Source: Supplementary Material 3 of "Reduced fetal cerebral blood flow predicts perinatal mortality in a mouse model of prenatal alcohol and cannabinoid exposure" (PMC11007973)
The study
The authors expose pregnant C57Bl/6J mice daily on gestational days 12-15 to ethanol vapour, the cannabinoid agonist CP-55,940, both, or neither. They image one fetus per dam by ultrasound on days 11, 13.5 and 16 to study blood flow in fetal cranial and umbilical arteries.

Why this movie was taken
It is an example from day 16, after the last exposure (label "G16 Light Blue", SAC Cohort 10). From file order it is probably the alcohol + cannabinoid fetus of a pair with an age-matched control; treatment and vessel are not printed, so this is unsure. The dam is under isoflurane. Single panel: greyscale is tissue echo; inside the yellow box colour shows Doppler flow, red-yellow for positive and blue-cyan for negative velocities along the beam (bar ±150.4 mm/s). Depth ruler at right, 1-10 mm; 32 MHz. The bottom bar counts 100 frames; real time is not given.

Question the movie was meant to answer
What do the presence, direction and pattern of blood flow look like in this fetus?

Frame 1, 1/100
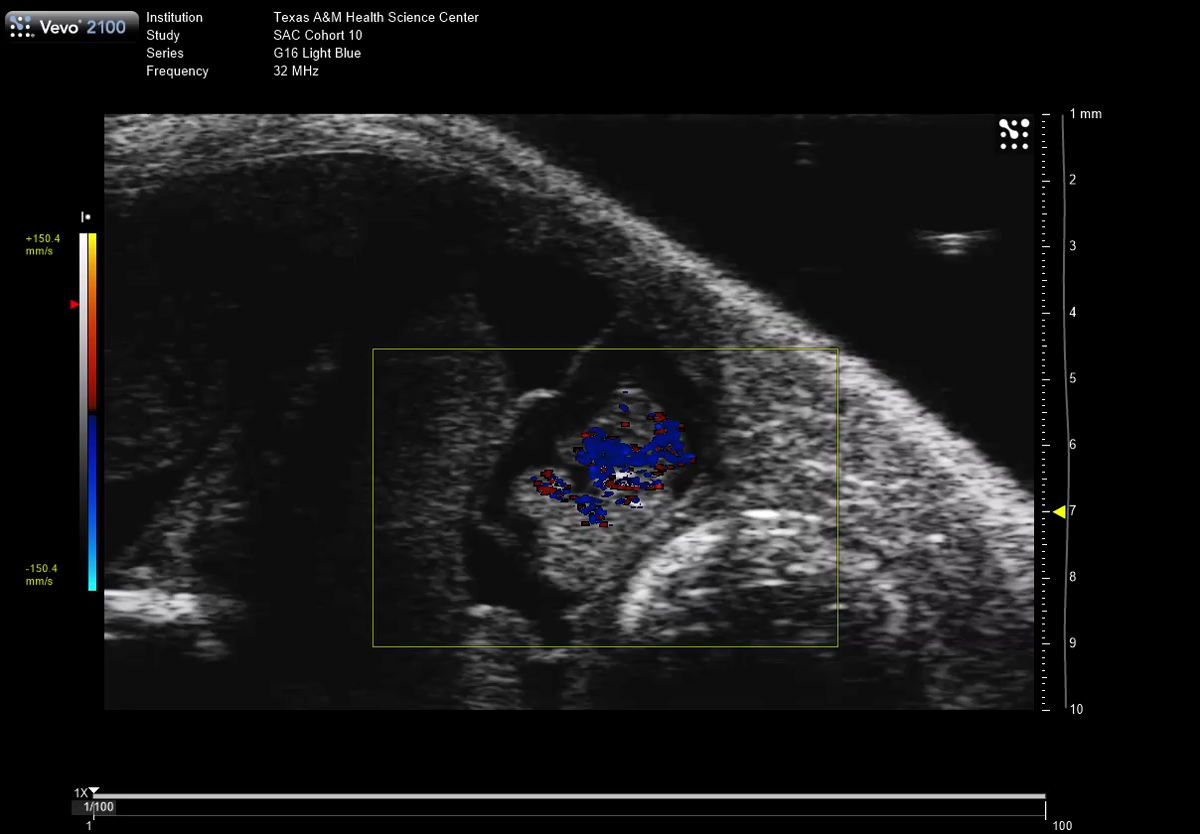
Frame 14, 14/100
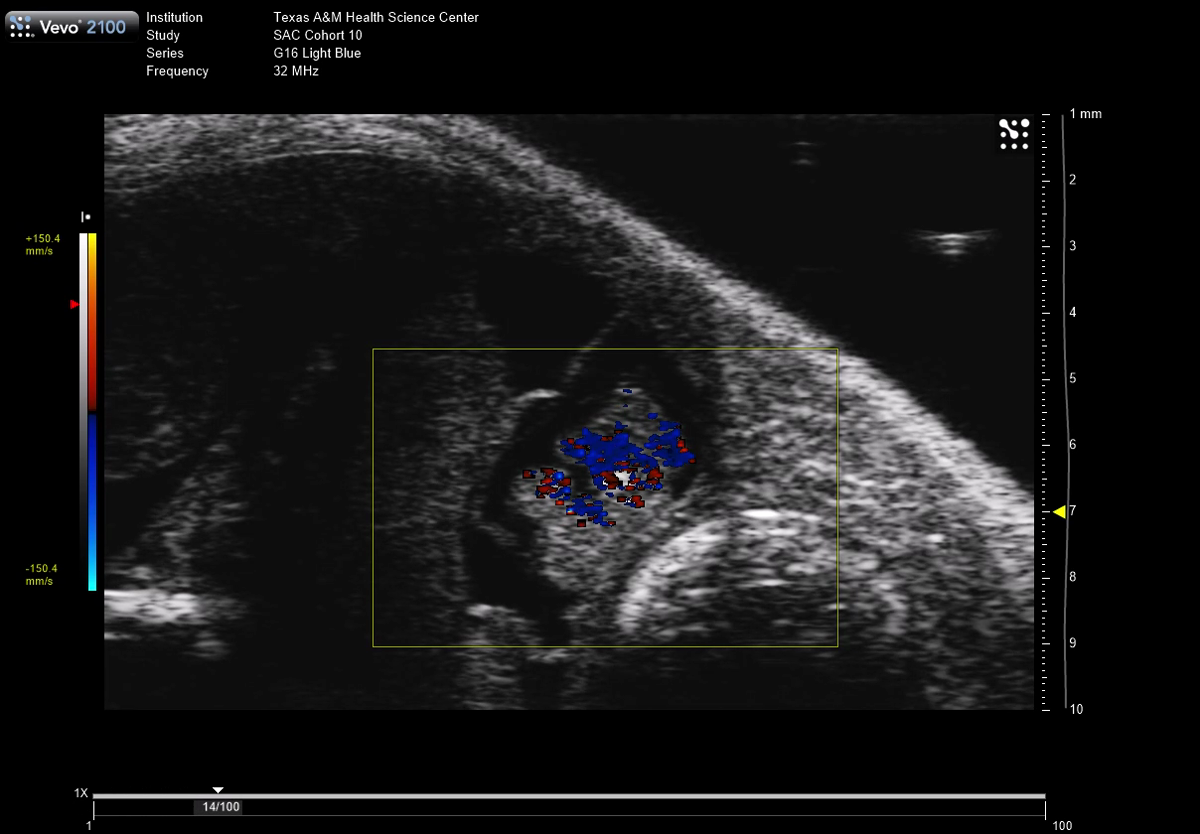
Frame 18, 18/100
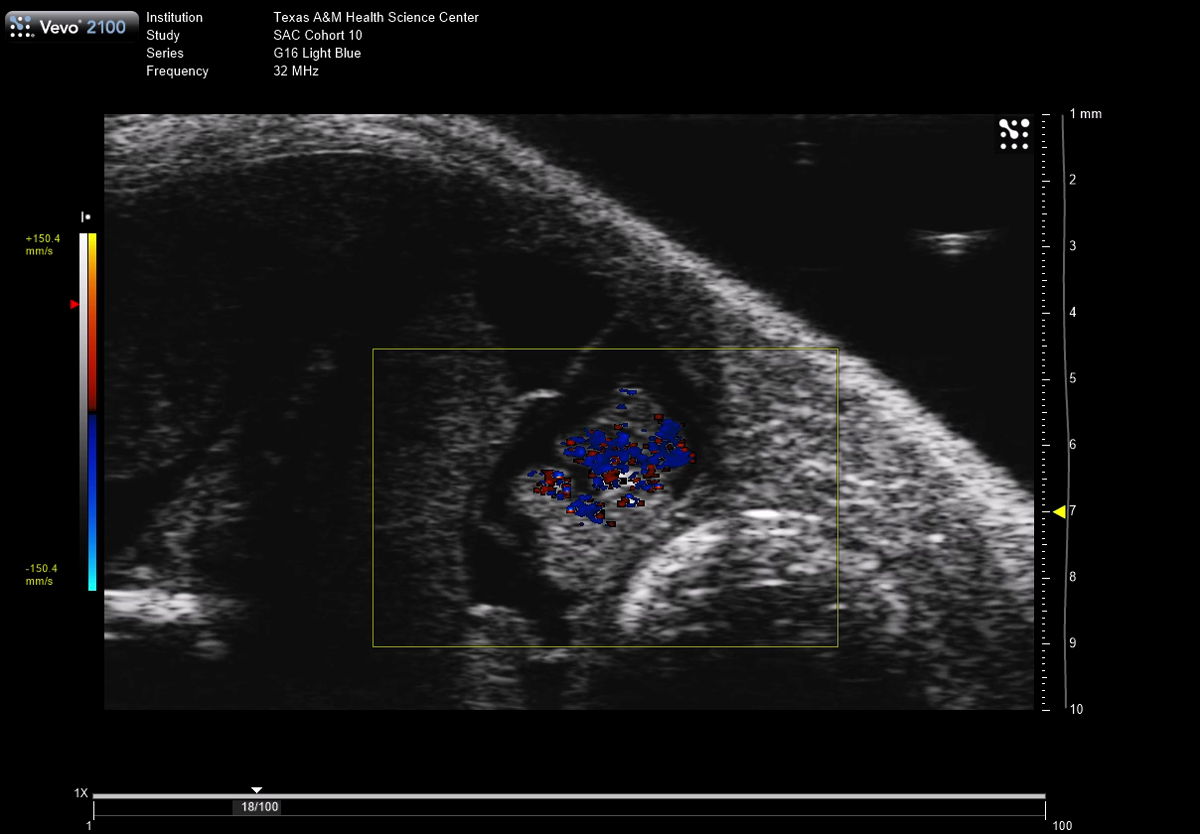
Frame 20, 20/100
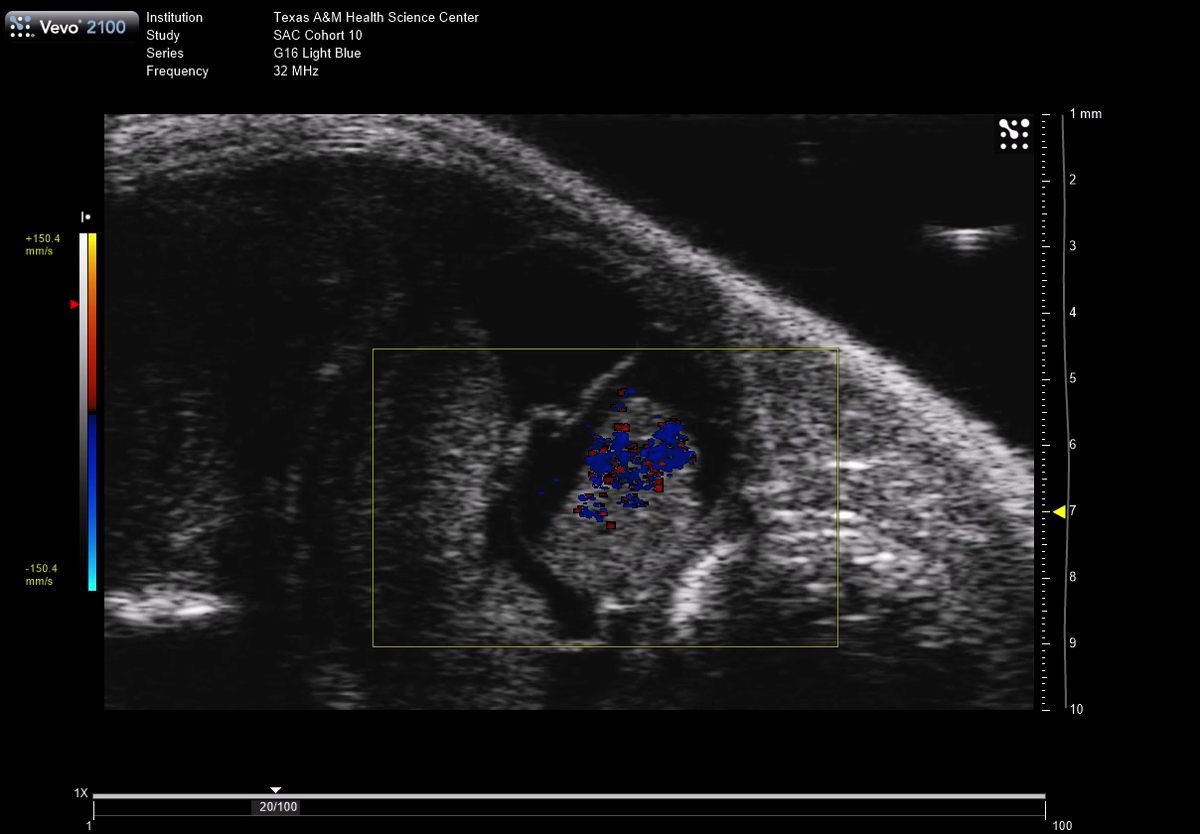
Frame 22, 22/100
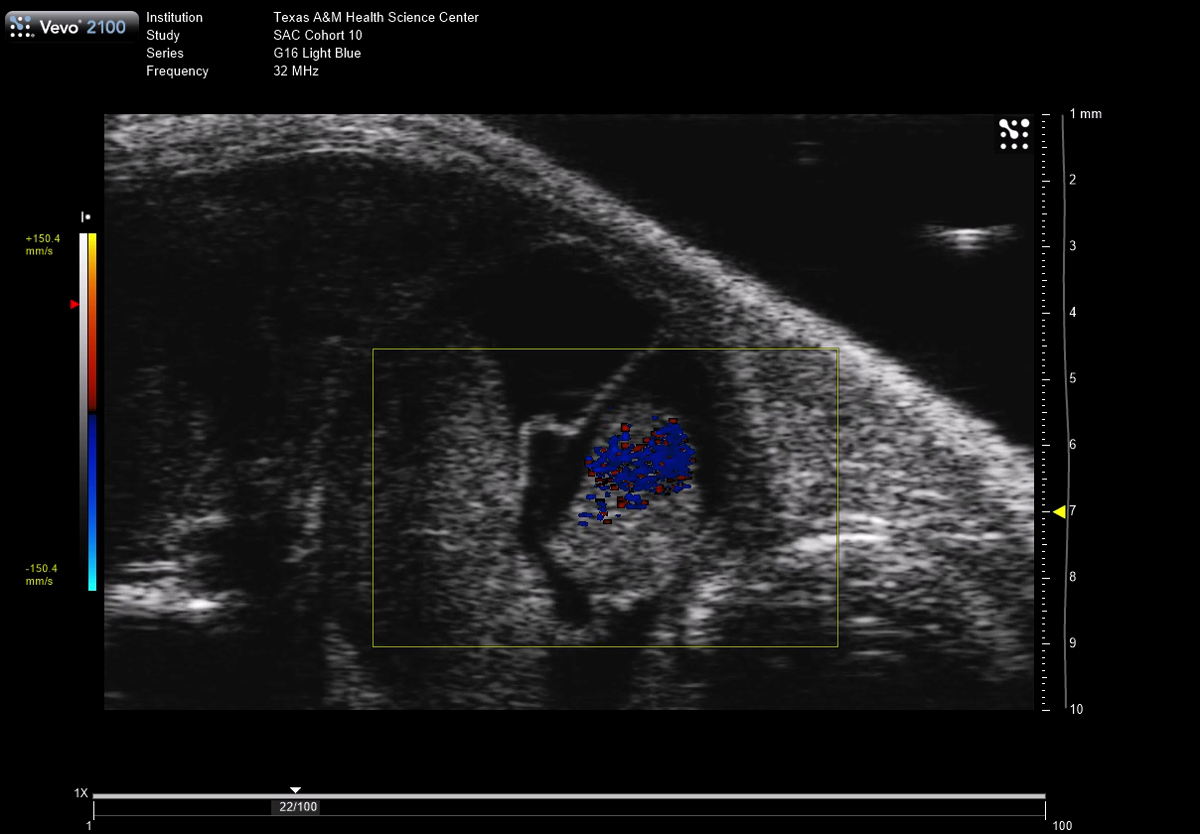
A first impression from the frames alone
No pulsing, tube-like flow anywhere in the box on day 16. The frames show only ragged, low-velocity, mainly negative signal in one lobe. Through three still periods it does not swell and fade, and no channel forms in the lobe, the neighbouring tissue or the dome. A living day 16 fetus normally has strongly pulsatile cranial and umbilical arteries, and the notes report that a pulsed-wave recording with the same label also lacks a beat. Inference: either circulation has failed in this conceptus, or the plane misses its heart and main vessels. If movies like this enter group averages, a non-viable or mis-sampled fetus could be counted as a drug effect on flow.

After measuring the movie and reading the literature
No fetal pulse seen in one day-16 scan
In one drug-exposed mouse conceptus, neither of its two ultrasound clips shows a heartbeat at an ordinary fetal rate, while both clips of one control fetus show pulsing flow; whether the conceptus was dead was not tested.

A living day-16 mouse fetus should show arteries that fill and fade with each beat. Whether this conceptus was alive cannot be settled here: no heart view, M-mode, umbilical spectrum, necropsy record or raw Doppler data is available.

What is seen concerns one affected conceptus and one control fetus. In 2 of 2 clips of the affected conceptus I find no beat at an ordinary fetal rate. The colour clip holds one ragged, mainly negative patch, median 10 mm/s, with no tube. It weakens and recovers by 20-30% at 3 of 3 dam breaths. Between breaths, modulation near the expected rate is only a few per cent with inconsistent phase. In the companion pulsed-wave clip, the gate sits inside the coloured lobe and gives about five seconds of baseline, brightened at breaths. Both control clips pulse: the spectral one at 2.3 Hz to about 100 mm/s, the colour one every 8 frames.

Several measurements speak against a simple 'no beat'. Red area and mean velocity carry a weak 14.3-frame component (p=0.035 and p<0.005). It lies near a breathing harmonic, but a very slow heart is not excluded. Baseline width in the pulsed-wave clip has power near 1.9 Hz, probably from the double bursts of each breath and stitching gaps; I did not test still periods separately. The injection test was at 0.085 cycles per frame, not the expected 0.14. The control's 8-frame rhythm is close to a third of its breathing period.

The paper already publishes the cranial half. It reports one cannabinoid and two co-exposed growth-restricted fetuses with near loss of cerebral flow, prints the flat trace (Fig 3C), and uses this clip for umbilical reversal (Fig 3D). I found no statement on viability at imaging; Supplementary Material 1 could not be read. A small lobe beside a folded membrane resembles staged resorption, described for days 7-13. I infer non-viability at about 0.55, with a missed plane and near-arrest as live rivals. A plotted CPR of zero, which needs a non-zero umbilical value unless assigned, cuts against death if this fetus is one of those points.

Figs 2B, 2E and 3A plot zeros in the exposed groups. That this conceptus is among them is not shown. On points read by eye, removing zeros moves ICA co-exposure versus alcohol from p=0.038 to 0.18, but co-exposure versus control persists and versus cannabinoid does not weaken (0.11 to 0.08). My readings do not reproduce the paper's own test, so this only motivates a reanalysis. The new part is small: one published example of reversal lacks a detectable cardiac rhythm.

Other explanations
1. Living fetus, plane and gate miss heart and main vessels: about 0.22. For: single plane, no identifiable anatomy, CPR of 0 implies an umbilical value. Against: the authors present this label as both cranial and umbilical example, and no tube-like vessel appears anywhere in the box.
2. Living, very slow or near-arrested flow, as the paper says: about 0.18. For: growth restriction; 14.3-frame component (about 70 per minute at 17 frames/s). Against: that component is weak, differs between channels, and lies near a breathing harmonic; the pulsed-wave trace stays at baseline.
3. Insensitive settings or slow sampling: about 0.05. For: gain and wall filter unknown; frame rate inferred. Against: 32 MHz in both, scale 150 versus 180 mm/s, and the pulsed-wave clip needs no frame rate.
Clutter or noise as the source of the colour fits all of these.

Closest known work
Nearest opened: PMC11007973 (source). Same animal label, same absent cranial flow; it reads this as altered flow in a living, growth-restricted fetus. What is left as new is only the lack of a cardiac rhythm in the clip used for umbilical reversal, and the open viability question.
PMC4037759 (opened, passages): ultrasound staging of C57BL/6 resorption: retardation, fluid loss, visible folded yolk sac, loss of heartbeat; differs in days 7-13 and no drugs.
PMC6953269 (search abstract only, not opened): histology of those resorptions.
PMC6497414 (search abstract only, not opened): alcohol and cannabinoid receptors in fetal cerebral arteries; no fetal death.

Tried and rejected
First colour decode cut off the bar and gave wrong signs; redone. The 16.7-frame whole-clip peak is read as the second harmonic of the dam's breathing. Apparent extra breaths in MOESM2 (1.1, 3.0 s) are old sweep data ahead of the cursor. Blockwise fits did not discriminate well (median R2 main 0.29, control 0.44, shuffled 0.14). Automatic ruler reading failed; sizes come from a gridded picture. Last frame is a near-duplicate and was dropped.
Weakness of the positive control: its 8.0-frame colour period is about one third of its 24-frame breathing period, and at 34 breaths/min it would be about 0.57 s, not the 0.41 s of its pulsed-wave clip. Breathing may contribute, or rate differed between recordings. The pulsed-wave control does not depend on this.

